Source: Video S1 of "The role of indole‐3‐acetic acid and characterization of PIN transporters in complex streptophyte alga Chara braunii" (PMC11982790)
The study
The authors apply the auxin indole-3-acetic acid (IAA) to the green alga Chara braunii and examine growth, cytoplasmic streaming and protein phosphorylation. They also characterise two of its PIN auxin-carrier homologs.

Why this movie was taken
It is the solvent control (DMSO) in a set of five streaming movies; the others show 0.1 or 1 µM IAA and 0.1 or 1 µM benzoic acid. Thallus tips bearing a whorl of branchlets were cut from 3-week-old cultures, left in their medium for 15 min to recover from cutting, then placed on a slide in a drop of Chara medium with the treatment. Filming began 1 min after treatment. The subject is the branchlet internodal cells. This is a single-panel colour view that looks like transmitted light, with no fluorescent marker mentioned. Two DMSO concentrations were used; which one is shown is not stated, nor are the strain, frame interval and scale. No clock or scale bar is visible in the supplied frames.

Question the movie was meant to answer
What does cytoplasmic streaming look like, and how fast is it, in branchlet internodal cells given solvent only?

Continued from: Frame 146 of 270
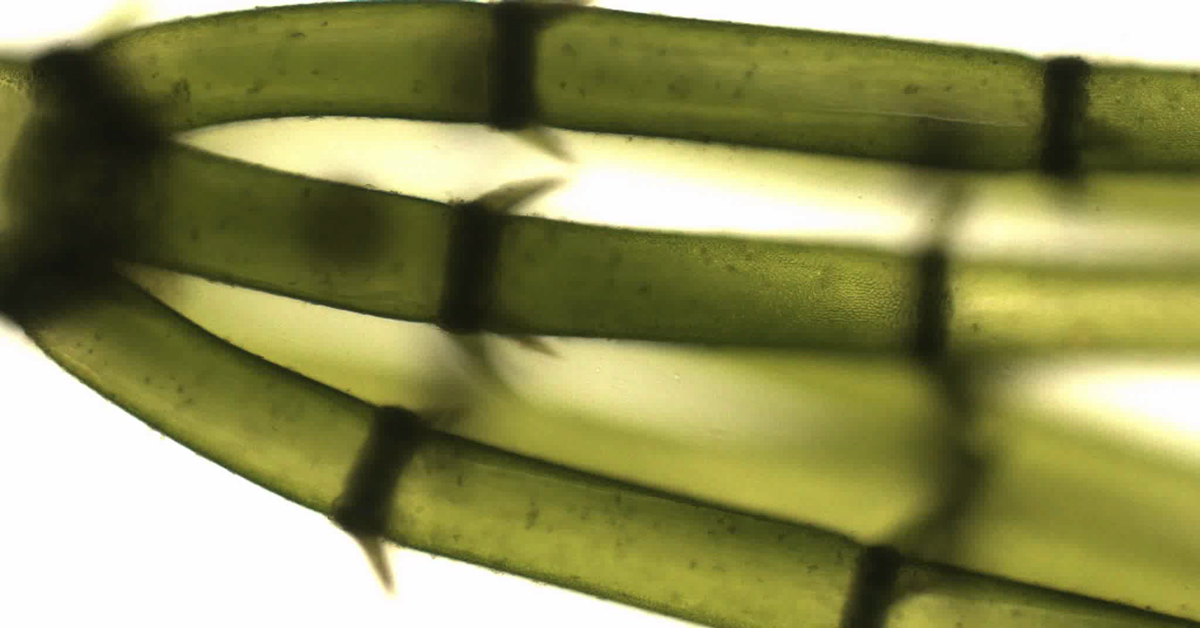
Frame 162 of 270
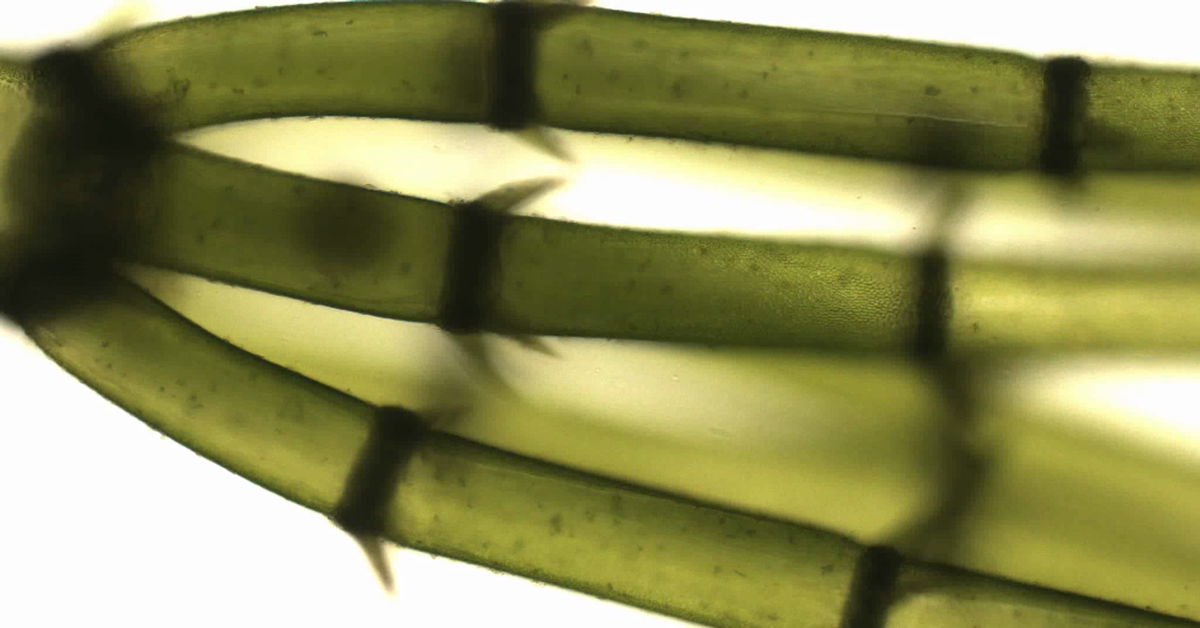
Endoplasm in the lower branchlet's second cell still flows tipward at much the same relative rate. Its well-defined clump advances a little over one-fifth of a cell diameter, while specks nearer the outer flank gain about a quarter. Steady myosin XI drive along cortical actin remains the likeliest cause of the flow, which is fastest near the flank.

The middle branchlet's second cell keeps nearly the same pace as the clump, by about a fifth of a diameter, while its chloroplast grain stays fixed. The two branchlets therefore stream at similar rates.

In the upper branchlet's second cell, two dark inclusions lie on either side of the pale line and move in opposite directions. The one outside it goes toward the far node, and the one just inside it goes back toward the first node by about one-seventh of a diameter. That is direct evidence for opposing streams with a neutral zone between them. No arrest is seen in this solvent control.

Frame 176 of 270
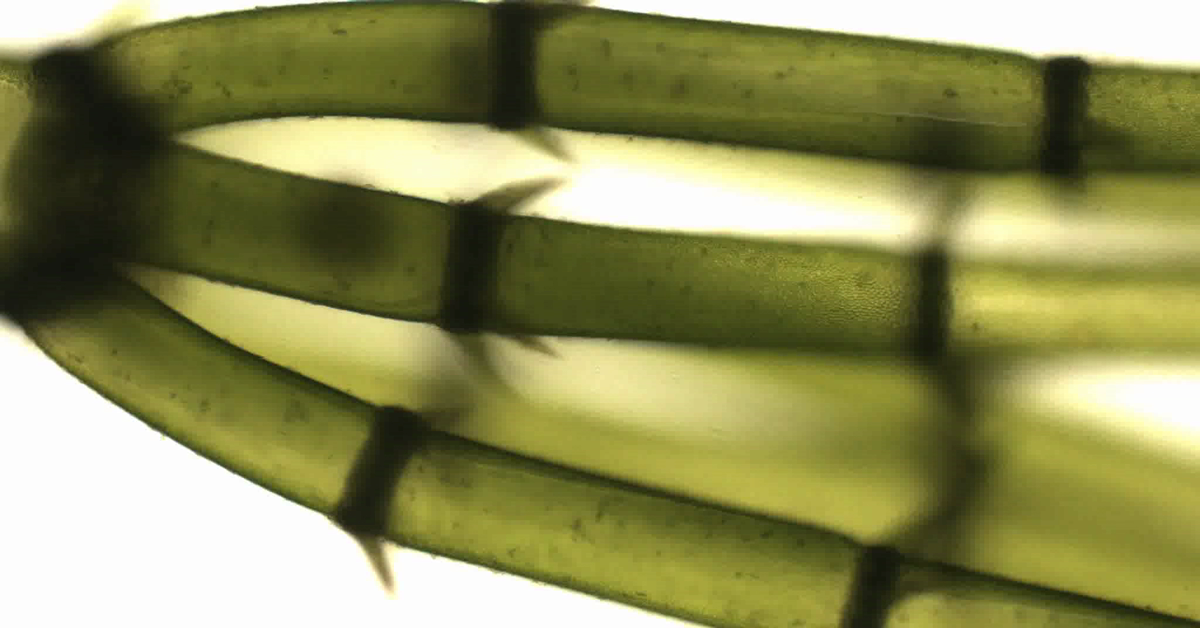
Endoplasm in the upper branchlet's second cell is streaming both ways. A large dark inclusion on the outer side of the pale line has moved about one-sixth of a cell diameter toward the far node. A smaller speck just on its inner side has moved about a tenth the other way, and the line itself held still. The line's identity as the neutral zone is now well supported.

In the lower branchlet's second cell, the clump advances nearly one-fifth of a diameter, so myosin-driven flow appears sustained. Uneven steps come at the frames where the compressed picture is redrawn, so they say nothing about the motors.

The middle branchlet's inclusions cover about one-eighth of a diameter tipward against fixed chloroplast grain, somewhat less than the lower clump. They may lie in slower fluid nearer a reversal zone or deeper in the vacuole. Tipward flow is visible in all three branchlets, and no arrest is evident in this solvent control.

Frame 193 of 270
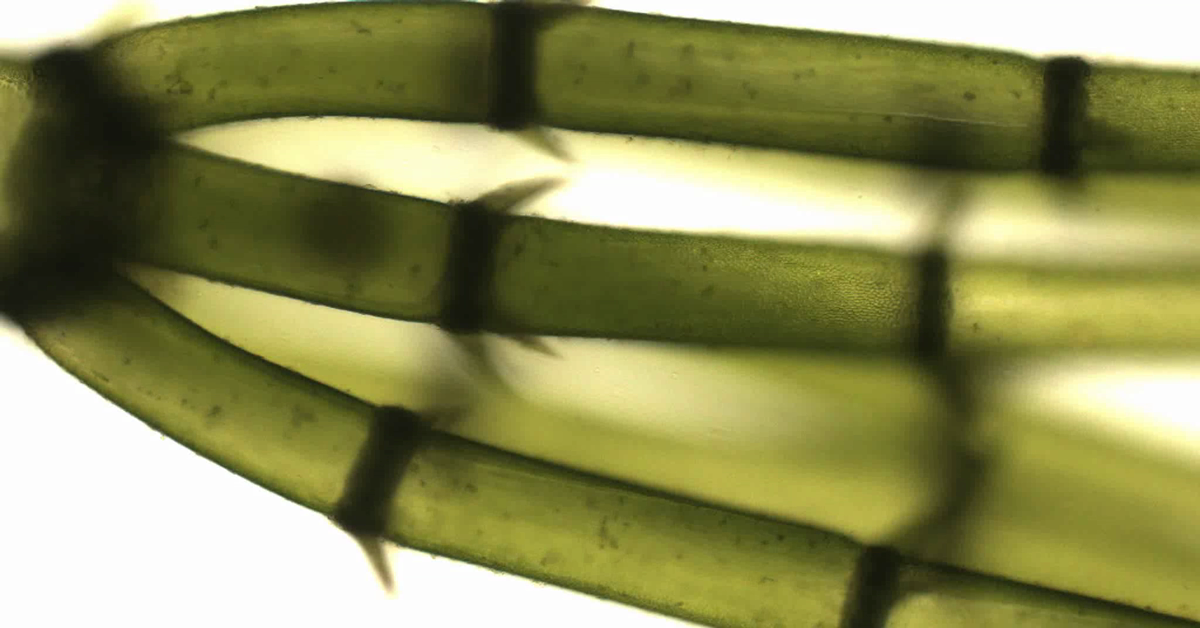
Endoplasm in the lower branchlet's second cell keeps flowing tipward. Its clump advances a little under a quarter of a cell diameter, close to the earlier rate, and its grains keep much the same arrangement, so they probably travel as an aggregate. Specks nearer the outer flank gain about 0.3 of a diameter, and on the inner flank a few return by about an eighth, so the stream is sheared across the cell.

A darker inclusion nearer the far node advances only about half as far as the clump. Flow probably slackens there because it must turn.

All three branchlets show tipward flow over this interval. The middle cell's inclusions gain about a sixth of a diameter past fixed chloroplast grain, and the upper branchlet's outer stream gains about a fifth. A few specks just outside its pale line hardly move, as expected beside a neutral zone, and one just inside it falls back by about a tenth. Nodes and particles in the medium hold still. No arrest is evident.

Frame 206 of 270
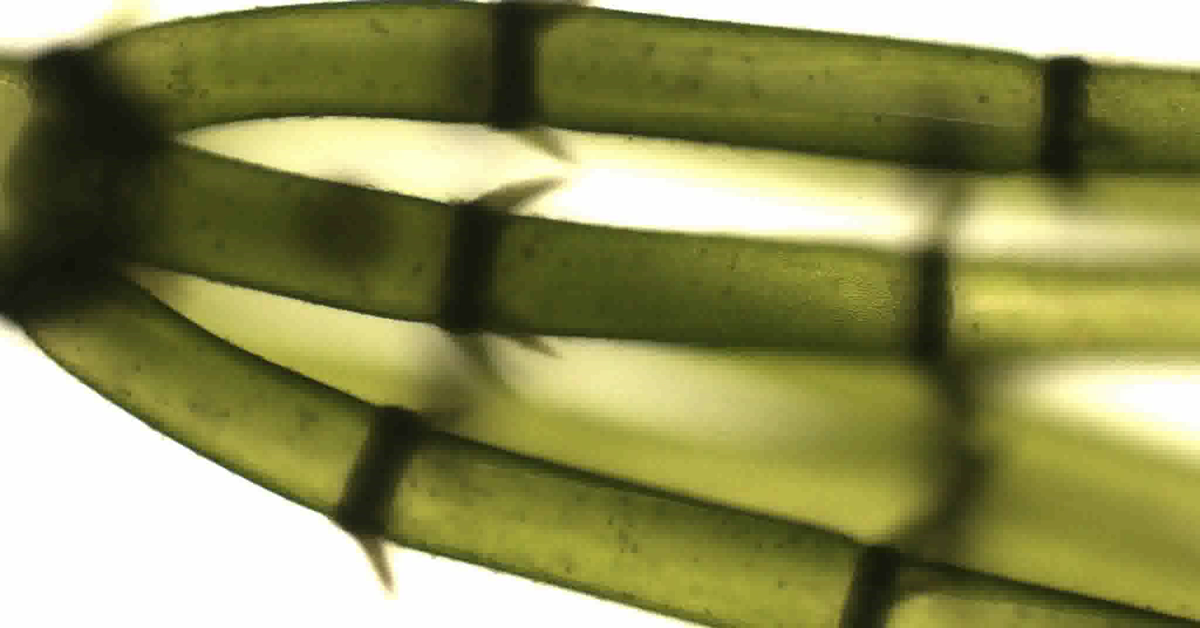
Tipward flow continues in the lower branchlet's second cell, and its speed varies across the cell. The clump advances nearly one-fifth of a cell diameter, specks nearer the outer flank slightly more, and those toward the inner flank less, until a few there go back toward the first node by just under a tenth. Nodes and particles in the medium hold still.

Such a gradient fits myosin XI driving thin endoplasm at the cortex in opposite directions on the two sides, with the sap between them dragged along. In *Nitella*, the vacuole likewise has a sigmoidal velocity profile (PMC4690613). Some of these inclusions are therefore probably in the vacuole and not in the endoplasm itself.

The upper branchlet's outer stream keeps a similar pace, with a slower return inside the pale line. The middle branchlet's inclusions creep tipward by about a tenth, a less secure figure because the late loss of grain and fine specks is compression. The solvent control shows no arrest or clear slowing.

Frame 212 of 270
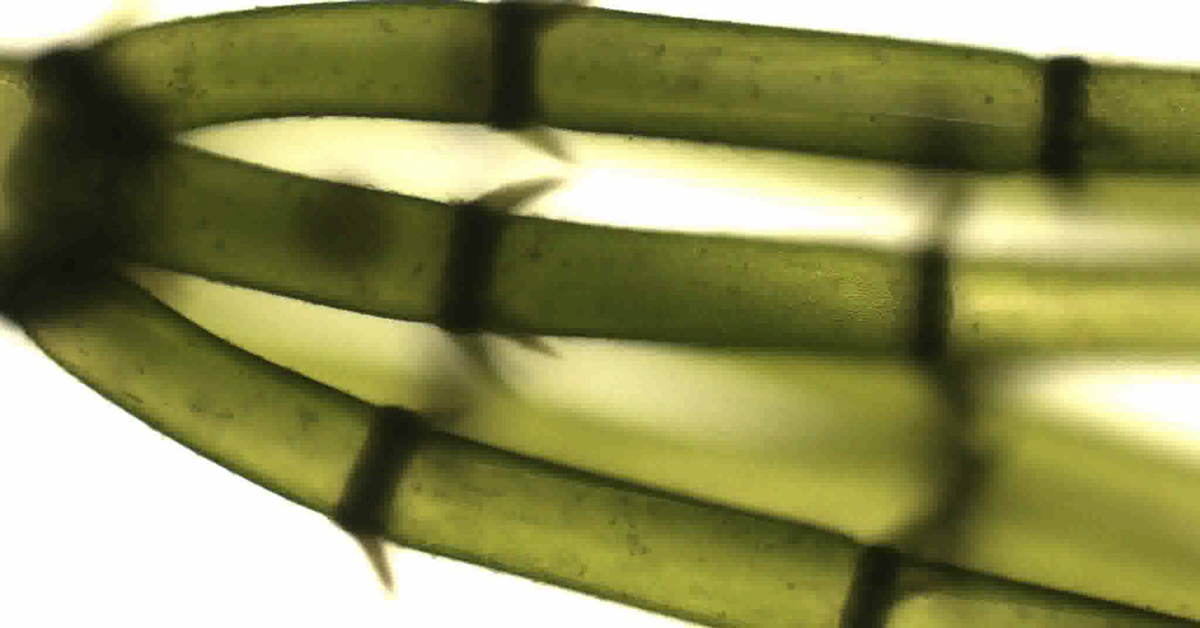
Endoplasm in the lower branchlet's second cell keeps flowing tipward, but the interval is too short to show more than a small step. The clump ends slightly closer to the far node, by less than one-tenth of a cell diameter, and the outer streams of the upper branchlet advance about as much, while nodes and bract cells hold still. That is what the earlier pace predicts for so few frames, so it fits unbroken myosin XI drive.

The middle branchlet and the slow inner-flank specks show no shift at all. Compression has frozen those parts of the picture, so their stillness is neither arrest nor anchorage. The dark speck next to the middle branchlet's first node cannot be judged here either.

The interval adds no new information about the return stream and gives no sign of a change of rate in the solvent control.

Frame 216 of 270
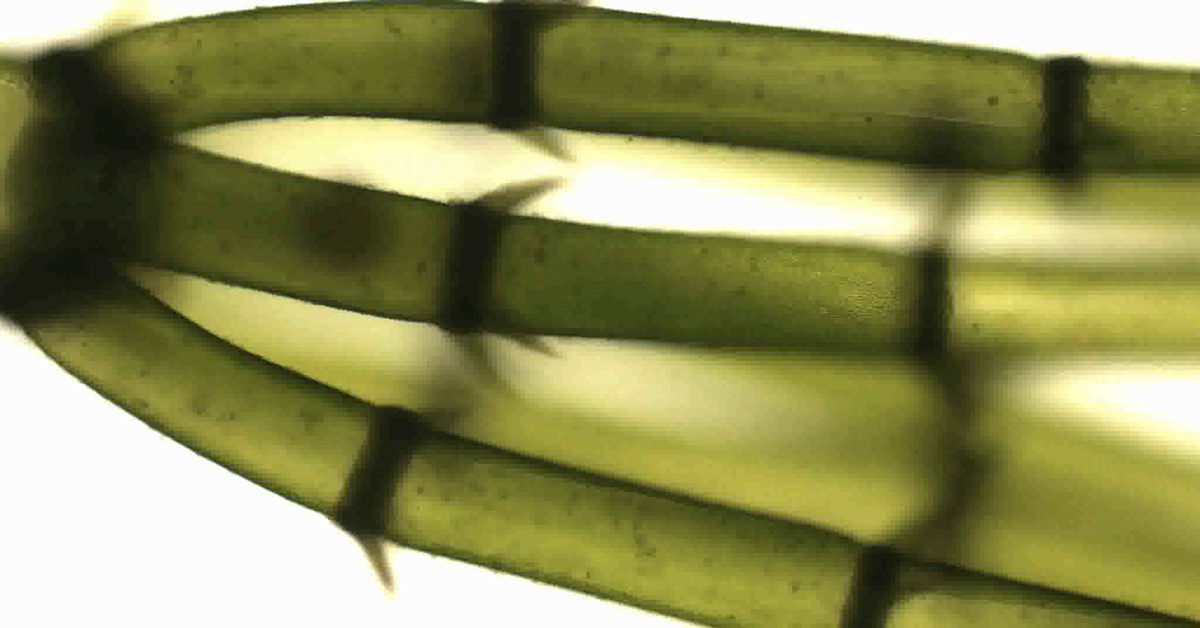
Endoplasm in the lower branchlet's second cell is still streaming tipward, though four frame steps are too few to add much. Its familiar clump hardly moves at first, then ends slightly nearer the far node in the last frame, by about one-twentieth of a cell diameter, while nodes and bract cells hold still. Specks in all the cells are redrawn in that same frame, so the hold and jump reflect video compression and not myosin XI motors stalling and restarting.

The redrawn frame shows that flow had continued meanwhile. Outer-flank inclusions in the upper branchlet and in the lower branchlet's basal cell reappear slightly farther toward the tip, while specks inside the upper branchlet's pale line reappear slightly nearer the first node. Dark streaks in the lower basal cell resolve into separate grains, because the smearing has cleared and not because the inclusions changed shape. The solvent control gives no sign of slowing.

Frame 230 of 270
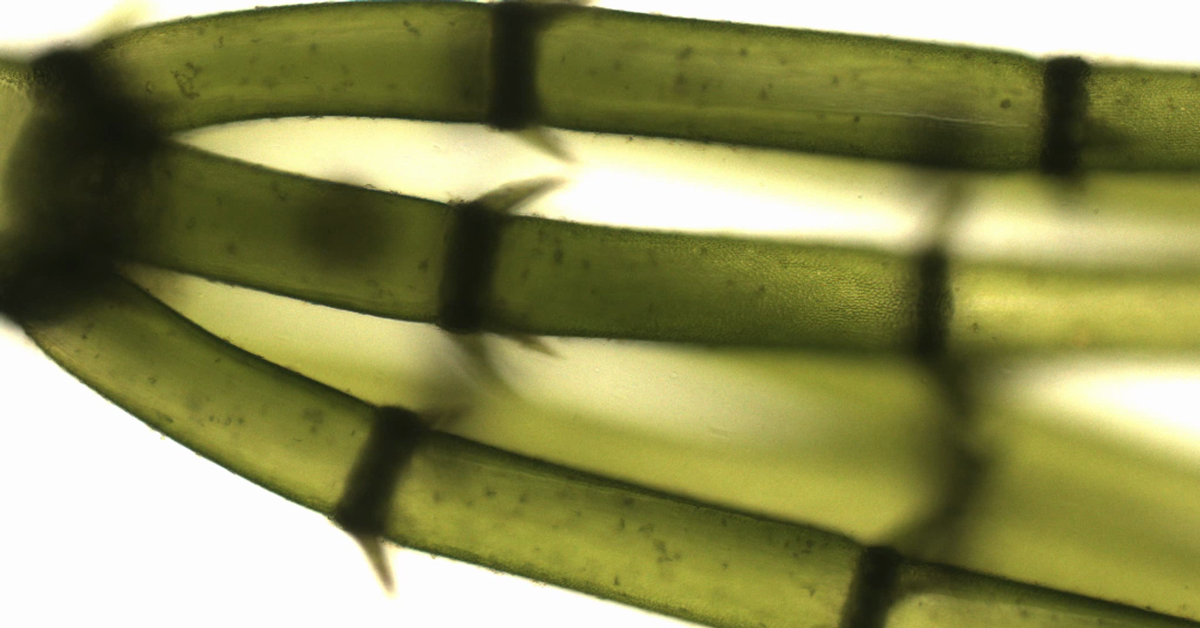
Endoplasm in the lower branchlet's second cell keeps streaming tipward at its earlier relative rate. The clump advances a little under one-fifth of a cell diameter, and specks nearer the outer flank gain about a quarter. On the inner flank, inclusions return by about a tenth. A faint pale line resolves again along that flank as compression eases. It lies at the darker cell edge, outside both the tipward and the returning inclusions, so it is more likely a wall edge than the boundary between streams.

In the upper branchlet's second cell, the dark speck just inside the pale line moves back toward the first node by about one-seventh of a diameter, while cargo on the outer side goes tipward by about a fifth. That line does separate the streams.

The cluster beside the main-axis node hardly shifts but opens out again into a loose ring, so it is a pliable aggregate turning in slow fluid. The middle branchlet's inclusions still gain tipward. The solvent control shows no arrest.

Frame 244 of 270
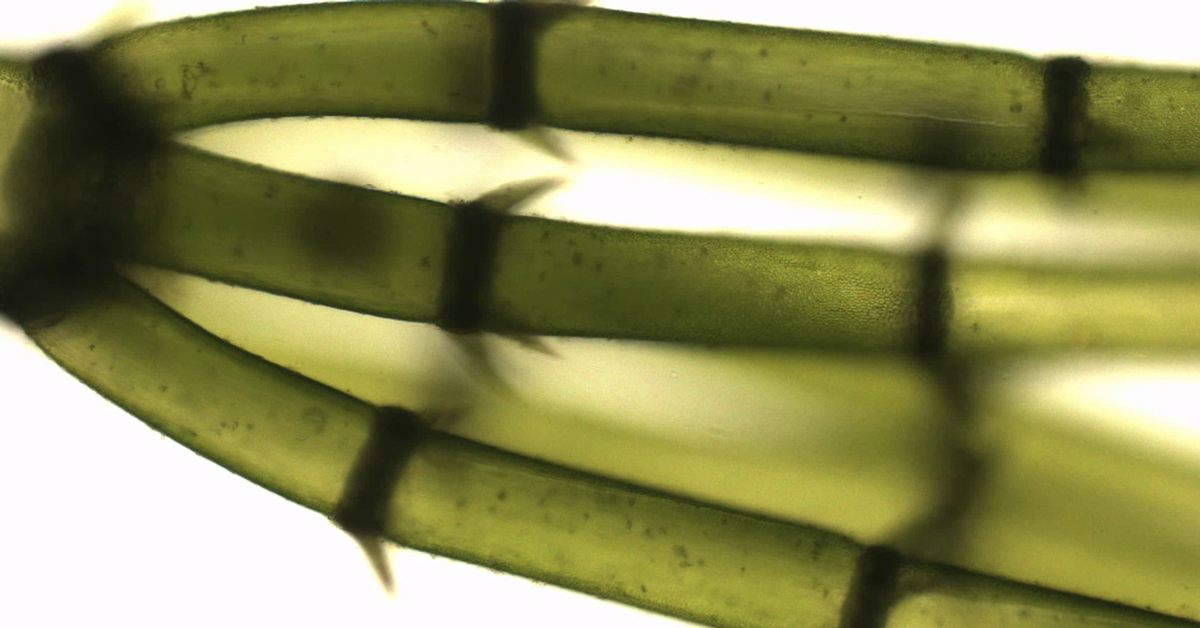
Endoplasm in the lower branchlet's second cell still streams tipward: its clump advances nearly one-fifth of a cell diameter and keeps roughly its shape. That repeats the previous interval of equal length, so sustained myosin XI drive still fits. Inclusions on the inner flank return by about an eighth.

The middle branchlet's second cell streams at nearly the same rate. Inclusions short of the fine chloroplast grain move tipward by about one-sixth of a diameter, while the grain and particles in the medium hold still. Specks nearer that cell's first node gain less, probably because they have only just left the slow corner of the loop.

In the upper branchlet's second cell, the small speck inside the pale line moves back toward the first node by about a tenth. It can be followed step by step, so this is return flow. Specks closer to the inner wall move back faster, by about a quarter, so flow rises with distance from the line on this side too. The solvent control shows no arrest.

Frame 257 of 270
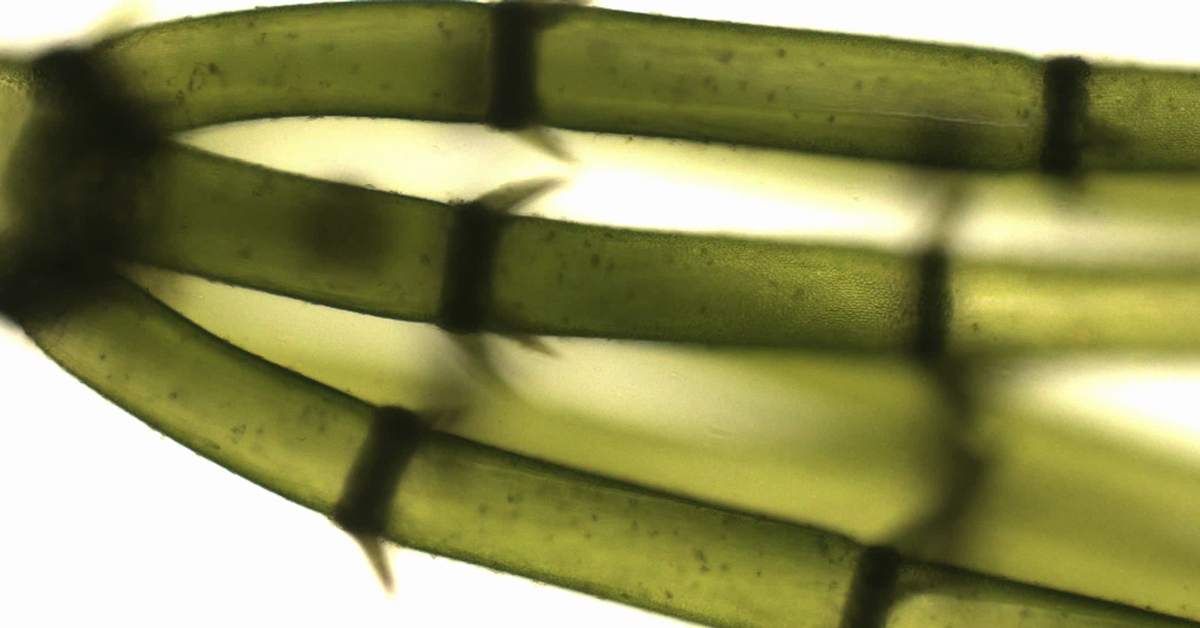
Endoplasm is streaming tipward in the second cells of all three branchlets. The lower cell's clump advances about one-sixth of a cell diameter, in line with its earlier rate, and specks nearer the outer flank gain about a quarter.

The middle cell's inclusions and the upper cell's outer stream each cover about one-sixth, while chloroplast grain and particles in the medium hold still. The three cells therefore stream at similar rates.

The return arm is equally clear. Inclusions on the lower cell's inner flank go back by about one-seventh, and those inside the upper cell's pale line by about a tenth beside the line and nearly a quarter closer to the wall. The fastest return thus roughly matches the fastest tipward flow, as expected for a closed loop.

The cluster beside the main-axis node is now a loose ring and slightly farther from the node. It is not lodged. It is leaving the cell end on the tipward side. Myosin XI drive appears sustained in this solvent control.

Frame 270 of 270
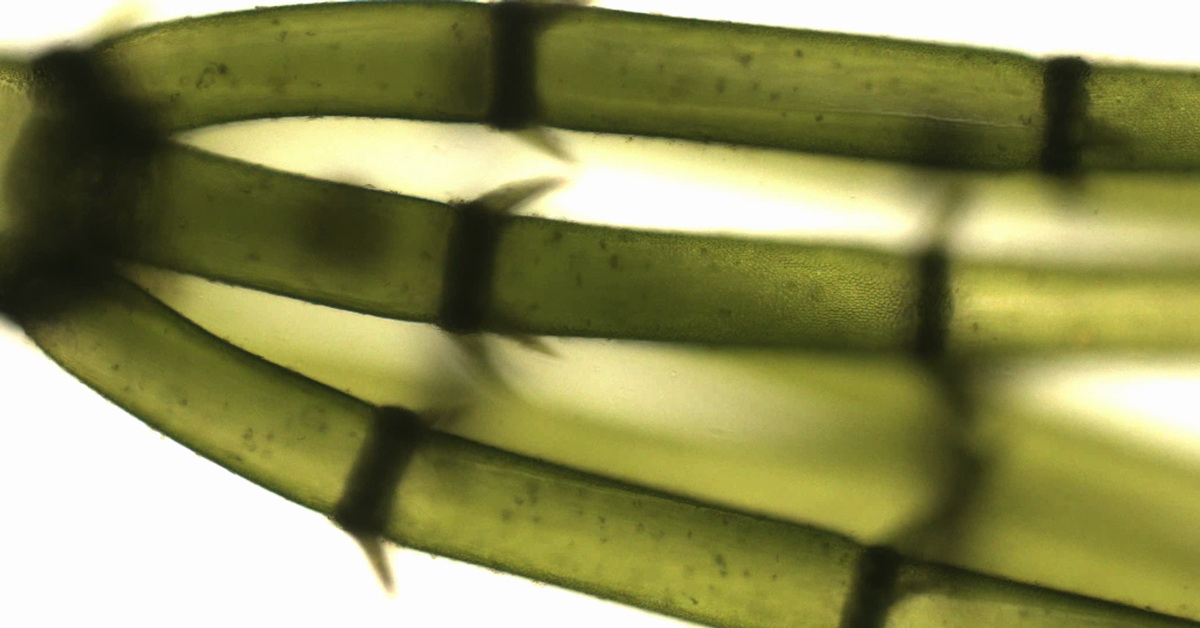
The streaming loop is still running in the branchlet internodal cells as the movie ends. In the lower branchlet's second cell, the clump advances about one-sixth of a cell diameter, matching the previous equal interval, while inclusions on the inner flank return by about one-seventh. In the upper branchlet's second cell, outer-flank specks move about as far tipward, and those inside the pale line go back by about a tenth beside the line and a quarter near the wall.

The middle branchlet's inclusions keep a similar tipward pace, with those near its first node slower as they leave the turn. The cluster beside the main-axis node keeps drifting away from that node, so it is slow cargo that has rounded the cell end.

The solvent control thus shows sustained rotational streaming, probably driven by myosin XI, with no arrest. Absolute speed needs scale and frame interval. If these cells were about 0.4 mm wide, roughly ten frames per second would bring the faster stream near the 70 µm per second known for *C. braunii* (PMC8872768).

